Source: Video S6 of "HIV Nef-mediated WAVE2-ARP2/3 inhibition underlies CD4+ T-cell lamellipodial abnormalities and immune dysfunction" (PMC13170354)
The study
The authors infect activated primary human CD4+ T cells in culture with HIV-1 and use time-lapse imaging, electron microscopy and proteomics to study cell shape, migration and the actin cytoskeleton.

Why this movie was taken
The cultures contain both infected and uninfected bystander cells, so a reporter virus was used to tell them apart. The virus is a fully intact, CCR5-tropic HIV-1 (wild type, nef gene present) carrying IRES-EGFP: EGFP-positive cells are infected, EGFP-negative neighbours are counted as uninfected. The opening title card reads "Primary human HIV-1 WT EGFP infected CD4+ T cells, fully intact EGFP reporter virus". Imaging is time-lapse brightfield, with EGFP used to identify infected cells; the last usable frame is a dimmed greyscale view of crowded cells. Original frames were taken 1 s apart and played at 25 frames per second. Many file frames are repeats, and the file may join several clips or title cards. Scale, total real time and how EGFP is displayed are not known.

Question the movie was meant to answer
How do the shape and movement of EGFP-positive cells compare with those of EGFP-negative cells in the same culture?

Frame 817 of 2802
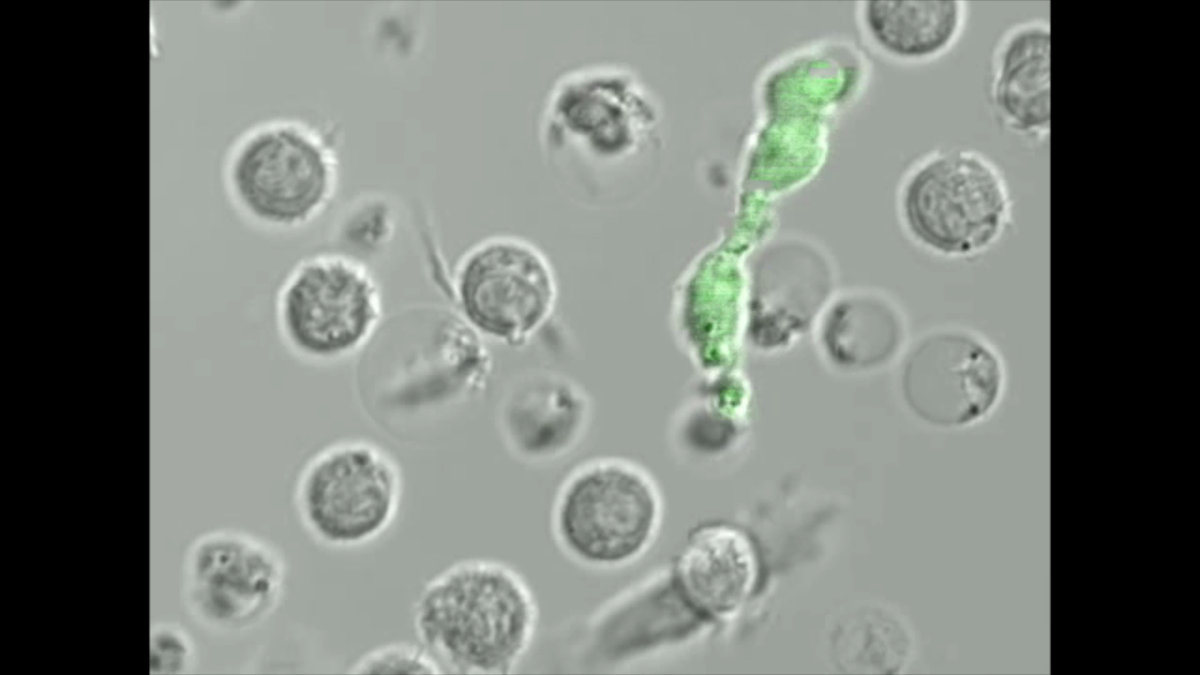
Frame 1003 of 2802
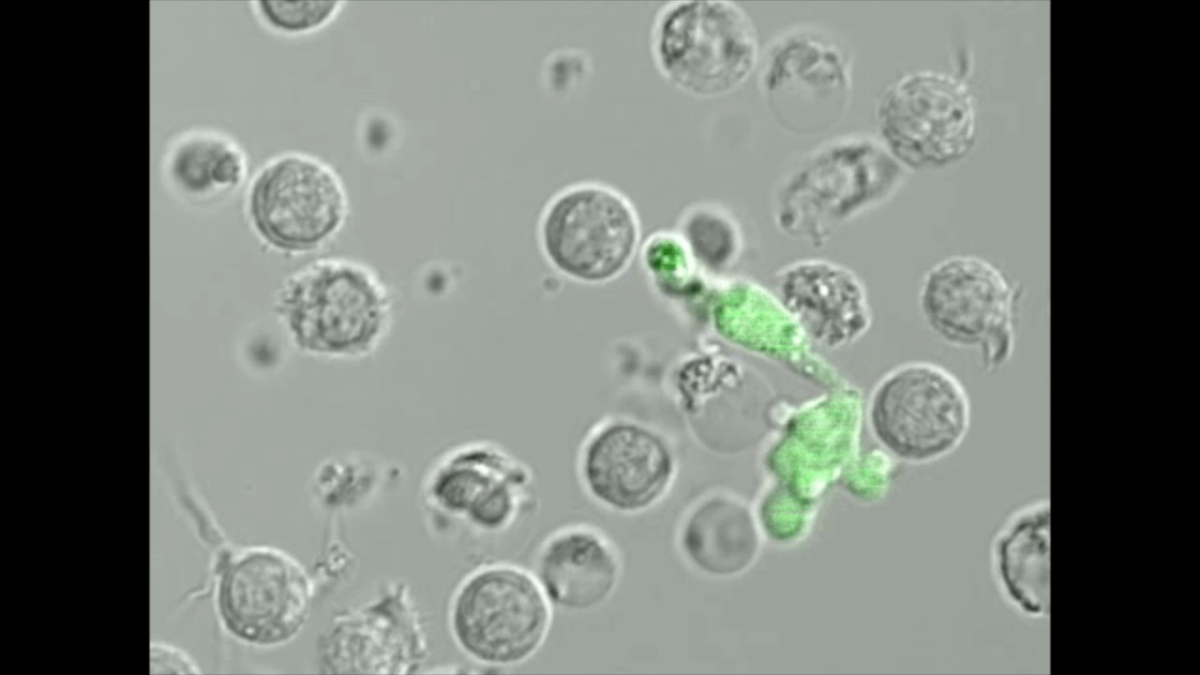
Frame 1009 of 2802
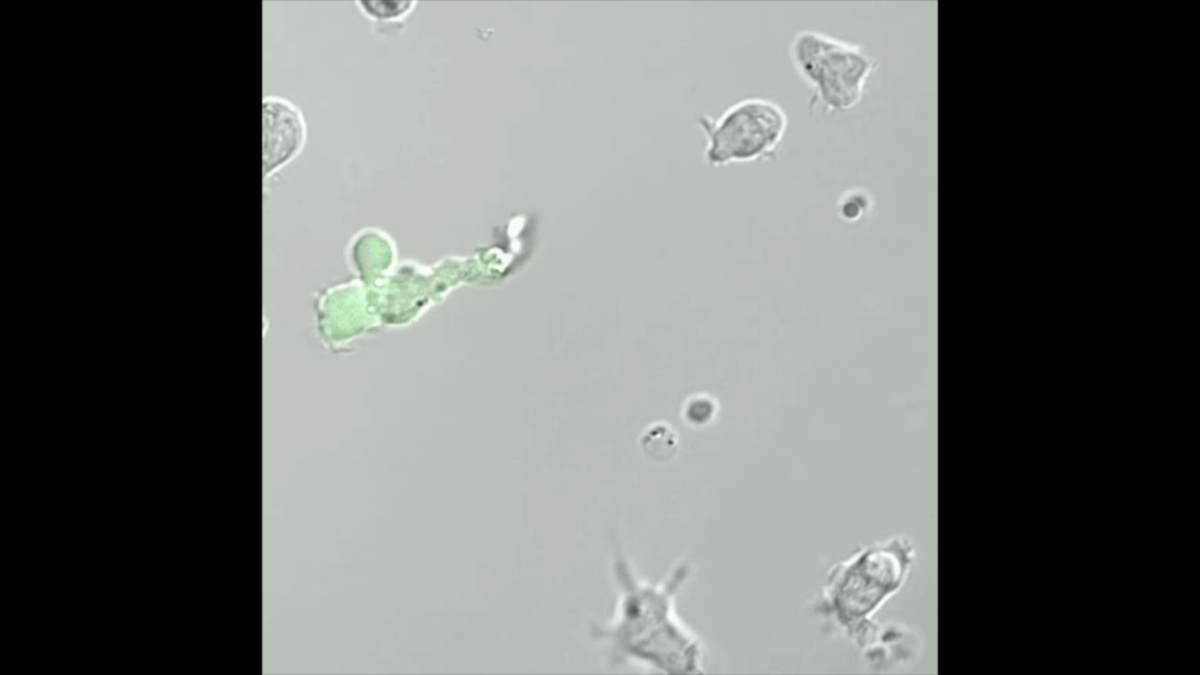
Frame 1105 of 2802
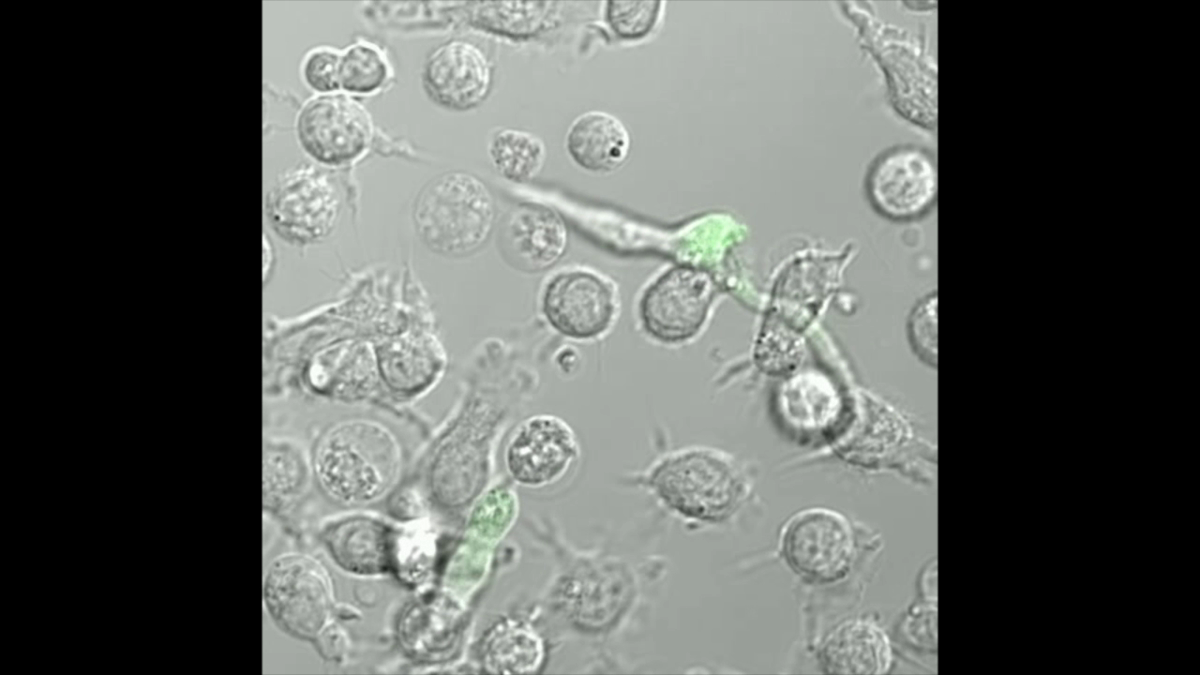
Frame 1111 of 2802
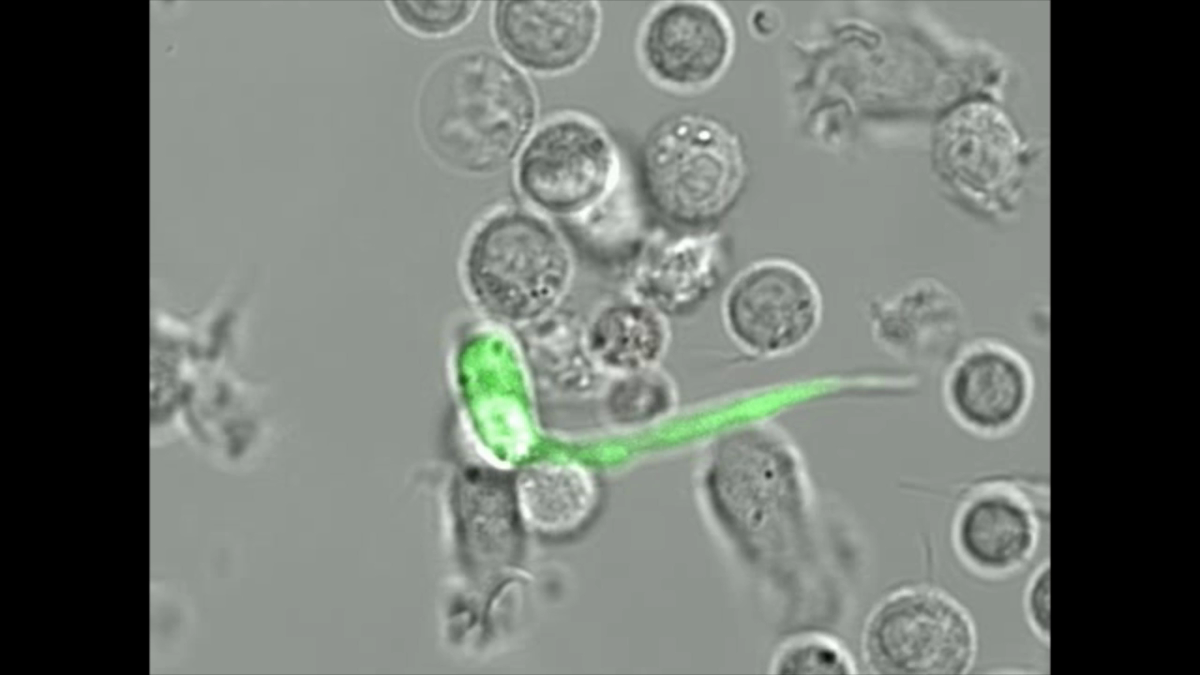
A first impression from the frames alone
Infected cells push out smooth, granule-free lobes where bystanders ruffle. EGFP-filled rounded lobes recur at the broad end of separate infected cells (719, 799, 957, 1003, 1711, 1885, 1891, 2569-2773). EGFP-negative neighbours in the same fields mostly have fringed, textured or spiky fronts. Lobes that exclude granules but fill with free EGFP fit pressure-driven blebs better than Arp2/3 lamellae. A shift in the mode of protrusion separates the groups better than length, tails or uropod-like stalks, all of which overlap. Weakened Arp2/3 or Rac activity, perhaps through Nef, is an inference. Few infected cells are shown, and they may have been selected.

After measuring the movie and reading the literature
Some infected T cells bulge at one end
In most clips of this movie HIV-infected T cells swell into smooth round lobes, often at one end, which is the "polarized lamellipodial blebbing" that the paper itself names, counts and attributes largely to the viral protein Nef acting on Arp2/3.

The mechanism cannot be tested in this movie: there is no actin marker, membrane dye or myosin inhibitor, and my scoring was not blind. What can be seen is shape.

Smooth, EGFP-filled lobes appear in 11 of 14 clips of infected cells. They sit at one end in seven clips, one of them weak; in four the lobes are all round or on a many-lobed mass; three clips show long or tapered cells without clear lobes. Clips may share cells, and the authors chose them. The final close-up has no EGFP, and its early part matches the preceding fluorescent clip, so it is not an extra case.

The contrast with neighbours is narrower than first stated. No polarized EGFP-negative cell with several smooth lobes at one end was seen in eight wide-field frames, but many neighbours in three of those frames have smooth outlines, not ruffles, and some carry clear domes and are probably dying. In the one stalked cell measured, lobes are clearer than bystander interiors on median, with overlapping ranges, and far clearer than the granule-rich neck. Tracking did not show that the lobed end leads.

Five other movies are compatible by eye. Infected cells in S4 and Arp2/3-inhibited cells in S5 make the lobes, sampled uninfected cells in S1 do not, Nef-deleted infections show lobes in about 4 of 24 crops, and S2 shows a separate rounded blebbing and syncytia. The last may explain the all-round or many-lobed clips.

The best explanation for the one-end lobes is weakened branched-actin protrusion at the front, replaced by blebbing. That rests on the paper's inhibitor, Nef-deletion and transgenic data and on independent work in which partial Arp3 loss made primary T cells bleb at the leading edge. Pressure drive is inferred, and the Nef-to-WAVE2 step is unproven, as the authors say.

Protrusion mode is not shown to be the better separator. Polarized blebs are about 16% of infected cells in Fig 3A, against about 22% Rhino and 27% normal.

None of this is new. The paper names polarized lamellipodial blebbing, shows it in Figs 1D, 2A and 3A-C, and the legend of this movie claims it only for EGFP-positive cells. The nearest independent paper opened is PMC7028084. What remains is a small detail about granule position in one cell. Blind scoring of neighbours and live actin imaging would refine a published result.

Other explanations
1. Pre-death or rounded blebbing: about 10% for the 7 one-end clips, about 40% for the 4 all-round clips. For: S2 shows rounded blebbing in infected cells, ballooned cells nearby. Against, for one-end cells: polarity and stalk persist through clips. No death marker.
2. Author selection inflates the contrast: certain to contribute; one cell is shown twice. Cannot create the lobes.
3. Syncytium or touching cells give lobes in some clips (1941-1996): about 30% for that clip; S2 shows syncytia.
4. Nef acting through PAK2/cofilin, or Gag, rather than WAVE2: about 25% as main route. Paper lists PAK2/cofilin as untested.
5. Higher contractility with Arp2/3 intact: 10-15%, untested.
6. Focus or overlay artefact: <3% for the lobes, which show in plain brightfield. Focus may explain part of the smooth bystander outlines.

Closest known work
PMC13170354 (source, opened): same movie and same reading, with counts; no live actin in new lobes. PMC7028084 (opened in passages): nearest independent paper; partial Arp3 loss in primary CD8 T cells gives balloon-like leading-edge protrusions and disrupted lamellipodia; no HIV. PMC7526481 (opened in passages): NCKAP1L/HEM1 deficiency impairs T cell leading-edge formation; no blebbing passage returned, no HIV. PMC2808253 and PMC4594015 (abstracts only): blebbing after microtubule loss; HIV-1 alters migration via Nef. The earlier 3D-collagen report of blebbing HIV-infected T cells is known only through the source's citation (its ref 39). Left as new: essentially nothing.

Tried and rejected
Close-up as a further case: rejected, frame 2571 matches the EGFP clip. Whether the lobed end leads: mean step cosine -0.09 to 0.31, lagged -0.15 to 0.30, in four clips, inconclusive and against a simple reading, with frames recentred. Growth rates: dropped because of duplicates and uncertain interval. First texture/match script gave no output, split into checks. A blanket 'bystanders ruffle' claim: narrowed after a check. Search for the 3D-collagen HIV blebbing paper: not found. Live F-actin, membrane dye, blebbistatin, blind scoring: cannot be run on these files.

